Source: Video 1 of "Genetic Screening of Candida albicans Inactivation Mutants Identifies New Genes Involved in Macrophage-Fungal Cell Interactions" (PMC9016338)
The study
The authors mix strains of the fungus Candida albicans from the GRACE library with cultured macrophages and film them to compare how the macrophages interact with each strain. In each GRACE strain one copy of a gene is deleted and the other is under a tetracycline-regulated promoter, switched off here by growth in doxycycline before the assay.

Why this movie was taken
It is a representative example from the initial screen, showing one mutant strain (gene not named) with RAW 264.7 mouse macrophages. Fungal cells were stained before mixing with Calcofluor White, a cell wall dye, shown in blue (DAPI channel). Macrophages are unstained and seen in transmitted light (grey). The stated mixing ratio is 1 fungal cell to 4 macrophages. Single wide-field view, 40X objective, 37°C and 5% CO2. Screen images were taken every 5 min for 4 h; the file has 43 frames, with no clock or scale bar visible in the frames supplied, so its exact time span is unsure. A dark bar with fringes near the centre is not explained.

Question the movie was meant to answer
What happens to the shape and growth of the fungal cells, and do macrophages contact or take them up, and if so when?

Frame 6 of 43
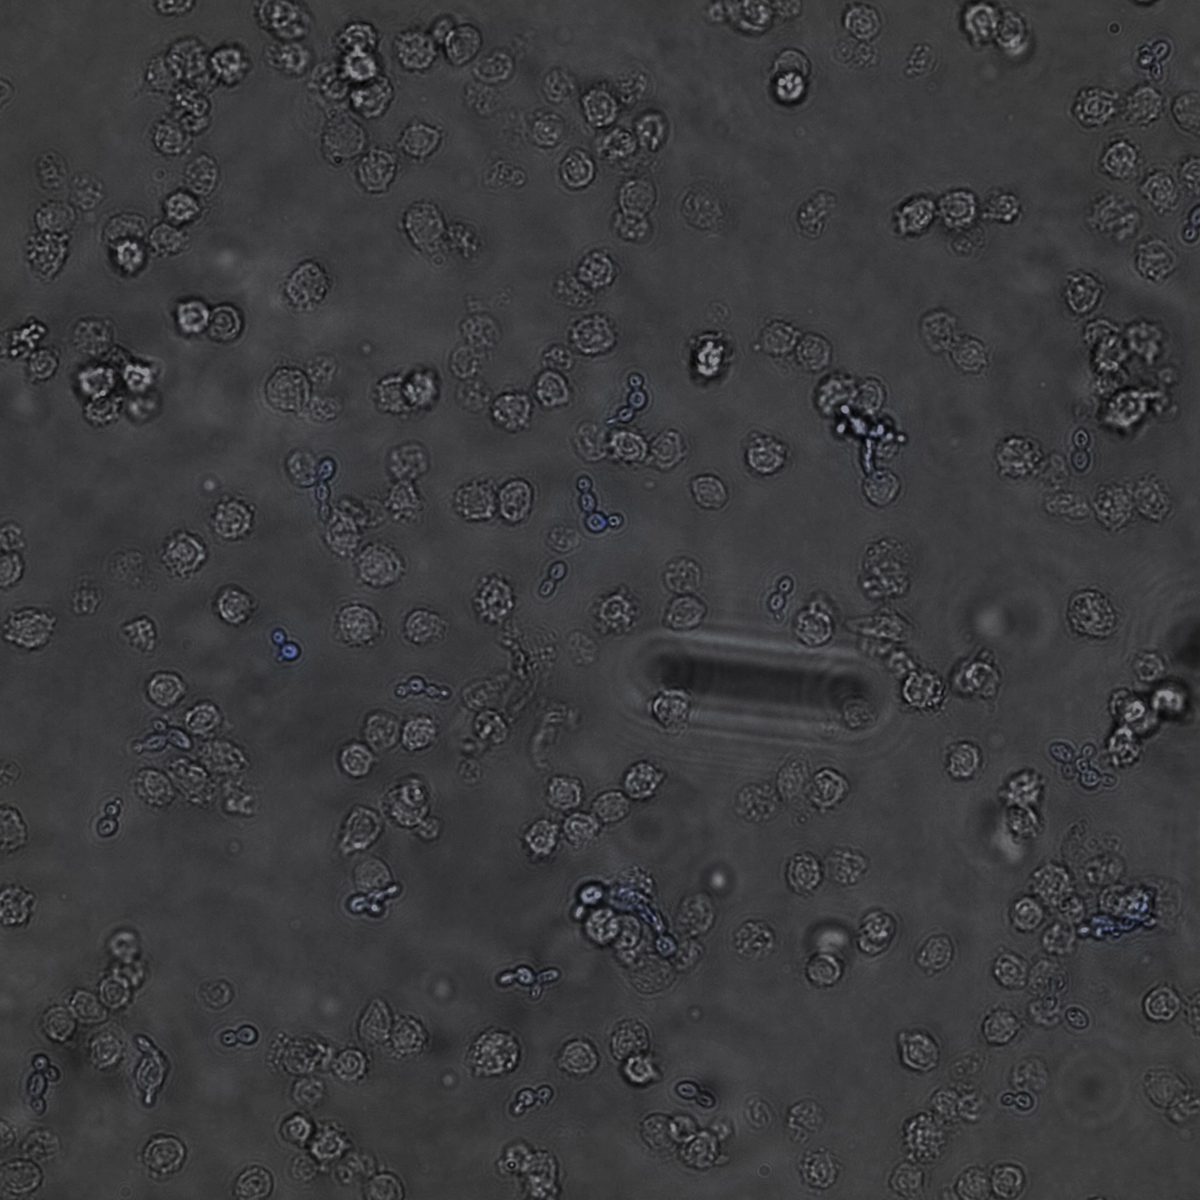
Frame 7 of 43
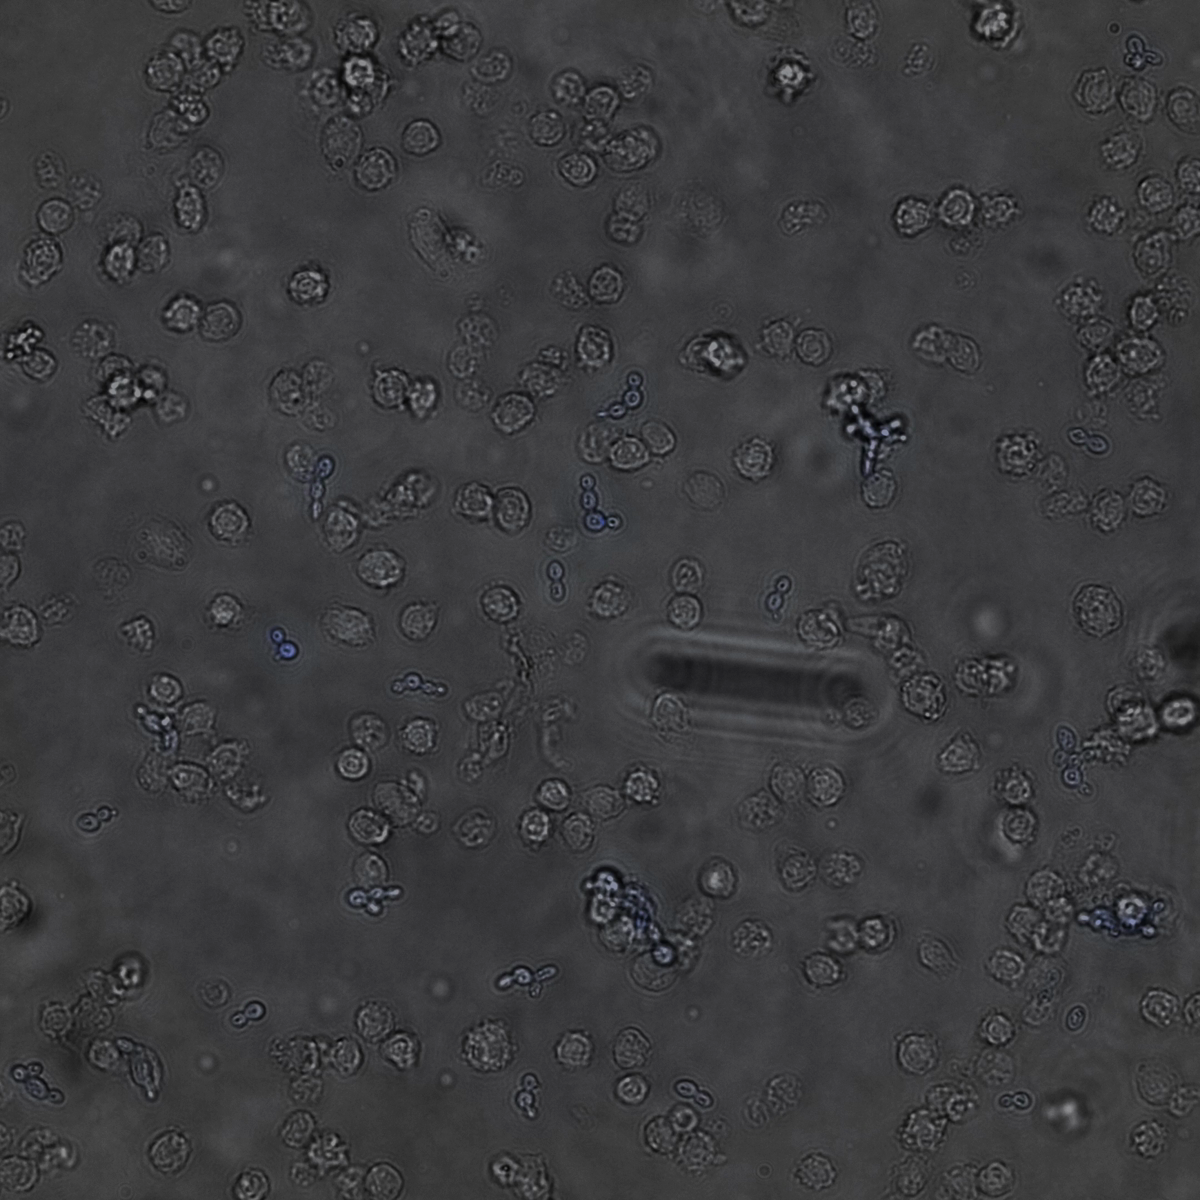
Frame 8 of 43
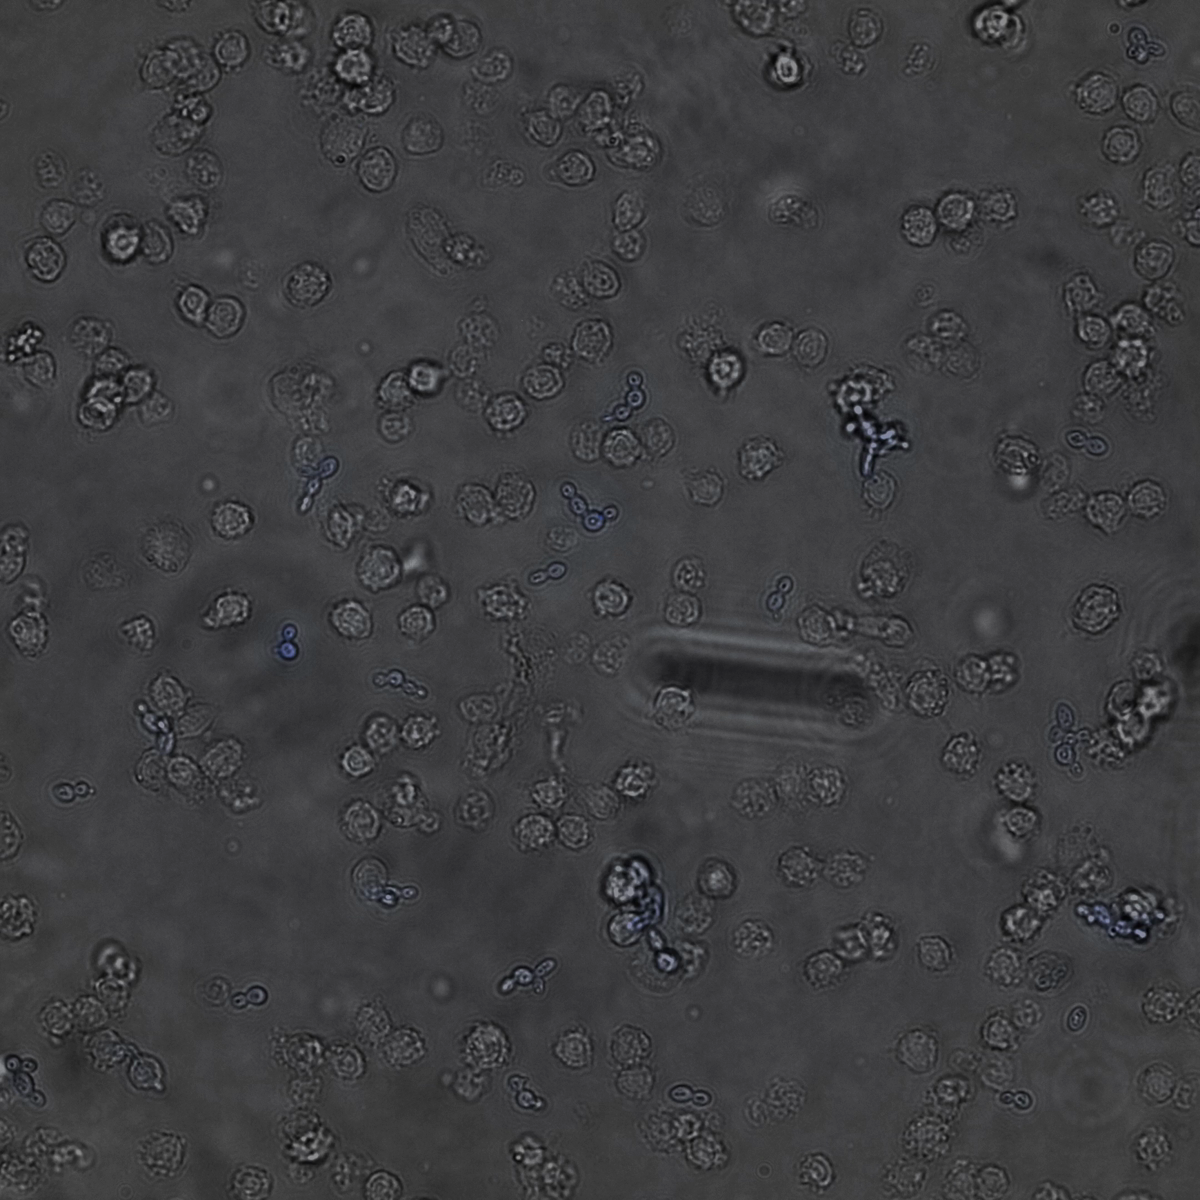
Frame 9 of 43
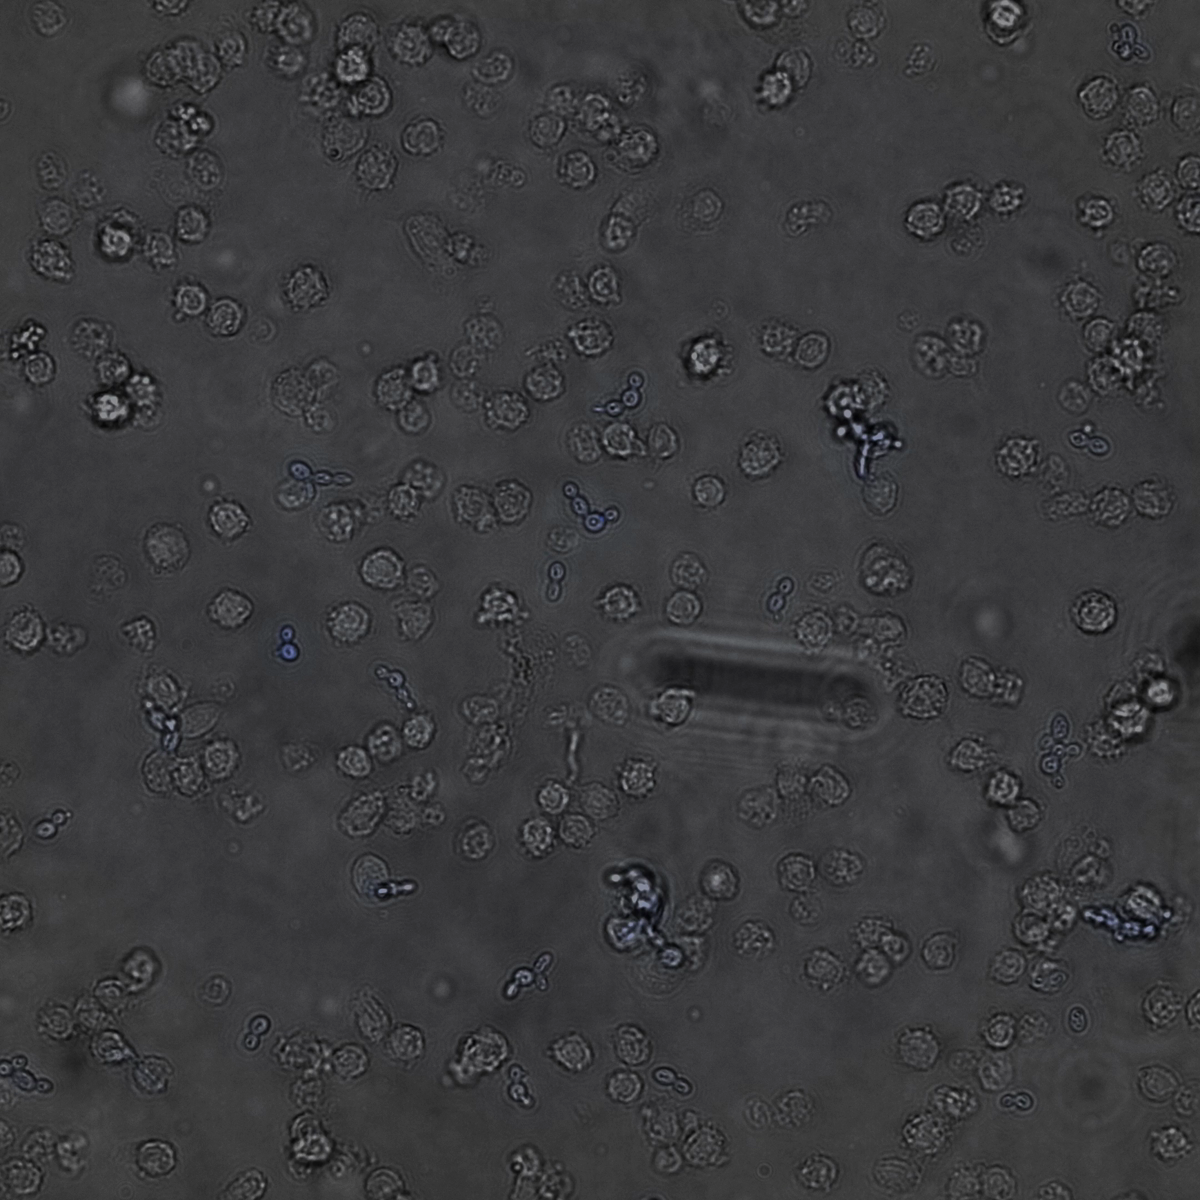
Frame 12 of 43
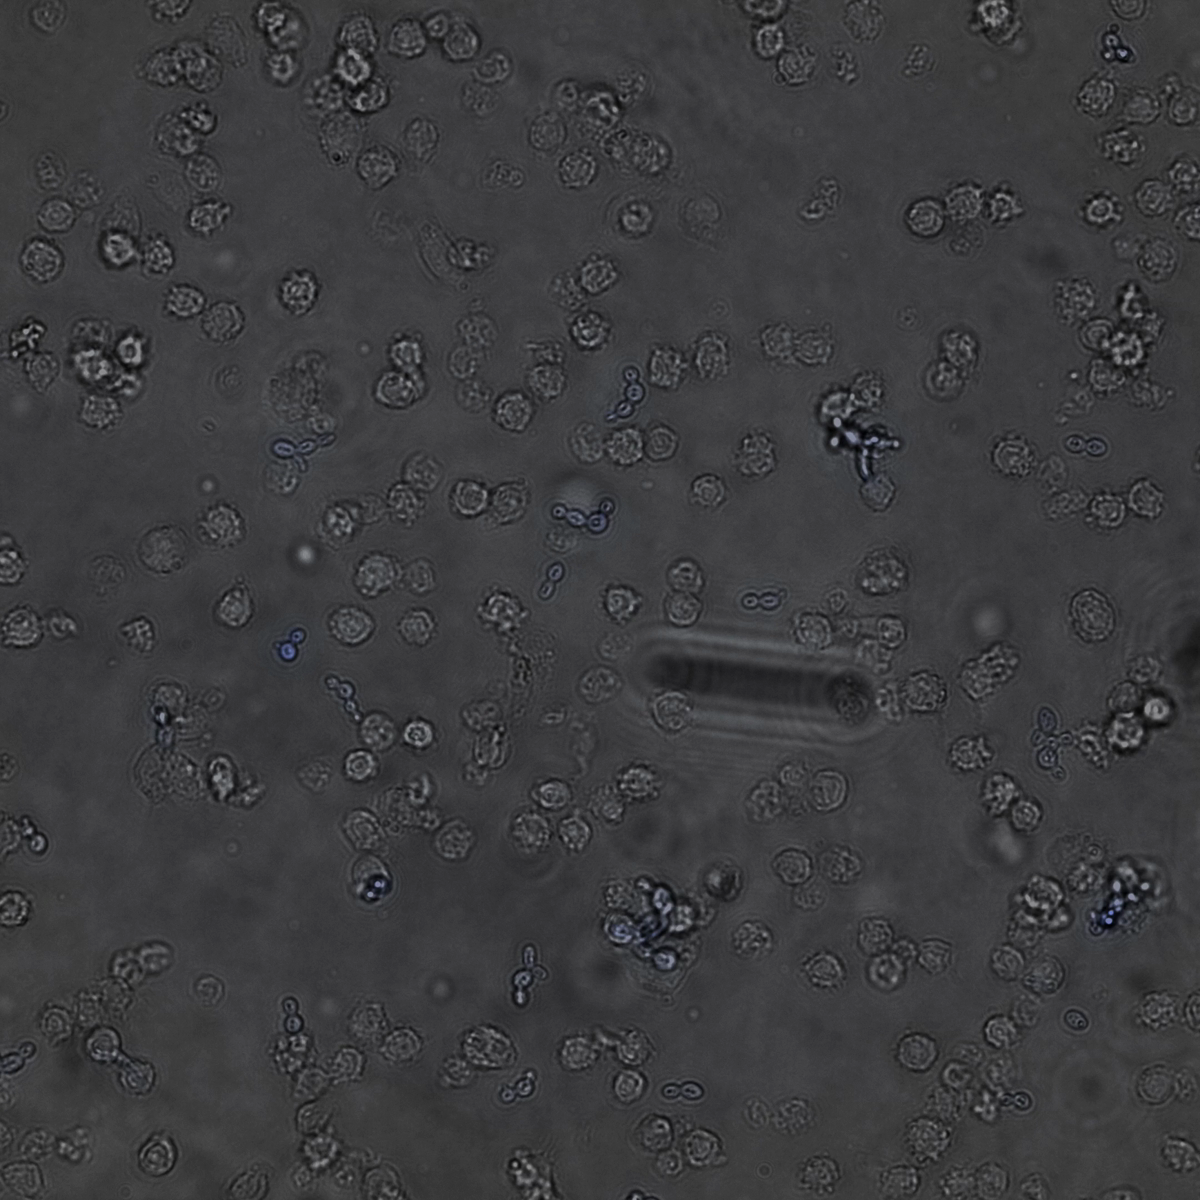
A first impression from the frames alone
Two macrophages hold opposite ends of one fungal chain and move apart along it for most of the movie. Seen: one macrophage first stretches along a chain, a neighbour takes the other end, and by about frame 20 they form a dumbbell with an exposed straight link that lasts to the end. Inference: each cell forms an open phagocytic cup from its own end, and neither can close while the other holds on. The late link looks greyer than other fungi at contact-sheet scale. It could therefore include unstained new wall or a membrane tether, which would challenge the notes' reading of old stained wall.

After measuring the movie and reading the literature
Two immune cells share one fungal chain
In one filmed event, two mouse macrophages seize the same short chain of fungal cells and stay joined by it like a dumbbell to the end of the film, as the bare stretch between them grows.

The mechanism in the finding cannot be tested here: there is no membrane, actin or outside-only stain and no z-stack, so neither open cups nor mutual blocking is shown. What follows rests on one dumbbell in this movie.

That event is real. A macrophage holds one end of a Calcofluor-stained chain in frames 3-5 and lies stretched along it in 6-8, while a neighbour meets the free end in 7-8. By frame 16 the first cell has rounded up at its own end, and a bare straight link joins the two until frame 43.

The centres are 43-51 px apart in frames 8-15, stay at 40-50 px to frame 25, and reach 68-76 px in 39-43. The stained span shows no sustained increase. The automated major axis is somewhat longer in frames 39-42 (79-87 px) than in 1-16 (66-79 px), so slight growth is possible, but it is less than the added separation. Dye under the right-hand cell falls by about half, also between frames with the same encoded background. That fits the cell drawing back towards the tip, though tilt in depth would look similar.

The grey link is stained fungus. It carries 4.9-5.2 units at the end against 5.2-6.3 early, and about zero or below in a control disc. It dips to 2.8-3.5 in several middle frames. The background encoding changes at frame 14 and back at 32-33, where the link reads 5.1-5.3, so coding explains part of the dip. Dye does not prove old wall, because cells newly budded elsewhere also look blue.

Shared uptake from both ends is the natural reading, but it is inferred. Late on, the right cell may hold little more than the tip, and the left cell looks ragged from about frame 26 and may be failing.

Sharing is not confined to this strain. It was seen at one site in Video 3 and one in the unstained wild-type Video 13, 2 of 3 movies opened. The paper reports outgrowth and stretching with other mutant groups and near-absent uptake of yeast-locked cells; Figure 1 plots rates only, and no mention of shared chains was found. Bain and colleagues already filmed a second macrophage taking the exposed part of a half-engulfed C. albicans, stretching and retracting, and a third taking the tip.

This is a long-lasting example of known behaviour. What remains unusual is how short the chain is, about two macrophage diameters.

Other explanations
1. Fungal growth pushes the cells apart (about 12% as the main cause). For: other fungi here bud into longer chains and their newer cells look blue, so dye does not prove old wall; major axis 79-87 px in frames 39-42 against 66-79 early. Against: the gain is far smaller than the added separation, span does not rise, and dye under the right cell falls.
2. Pure membrane tether (about 2%). Against: 4.9-5.2 units of dye at the end against about 0 or below in the control, and continuity with the chain seen before the second contact. For: dye dips to 2.8-3.5 in several middle frames. A membrane sleeve over the chain is not excluded.
3. Two fungi end to end (about 3%). Against: it looks like one object in frames 2-6. No z-stack to settle it.
4. Tilt or folding of the chain (about 15-20% as a contributor). For: focus and contrast change, the link becomes bright-centred. Against: separation stays high from frame 28 to 43.
5. The left macrophage is dying and merely adherent (about 15%, compatible with the main reading). It looks ragged from about frame 26; no death marker.

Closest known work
Nearest: PMC3430864 (opened). Live imaging of J774.1 macrophages with C. albicans: a yeast is engulfed leaving its hypha exposed, a second macrophage engulfs the hypha and stretches extensively, its membrane retracts, and a third later takes the tip. Same: several macrophages on one fungus, stretching, retraction, partial engulfment without lysis. What is left as new: a chain of a mutant captioned yeast-locked in place of a growing hypha, and a long-lasting straight dumbbell, in 1 event.
PMC5897098 (opened for keywords, no match; abstract): incompletely sealed tubular phagosomes on hyphae; the abstract describes no second phagocyte.
PMC8053999 (keywords no match; abstract): macrophages fold hyphae.
PMC3305454 (keywords no match; abstract): stages of C. albicans uptake.

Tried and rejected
A drift check on a crop near the event failed because cells moved through it; redone on the dark bar with a planted shift. Thresholded blue objects broke up in frames 27-37, so length there is unreliable. A population blue measure mixed fungus-bearing and fungus-free blobs and was not used as a control. The grey link as proof of new wall or membrane was rejected: the link stays stained, though the mid-movie dips are only partly explained by encoding. Literature searches for tug-of-war, shared targets and filament ends found no named dumbbell; a check led to PMC3430864.

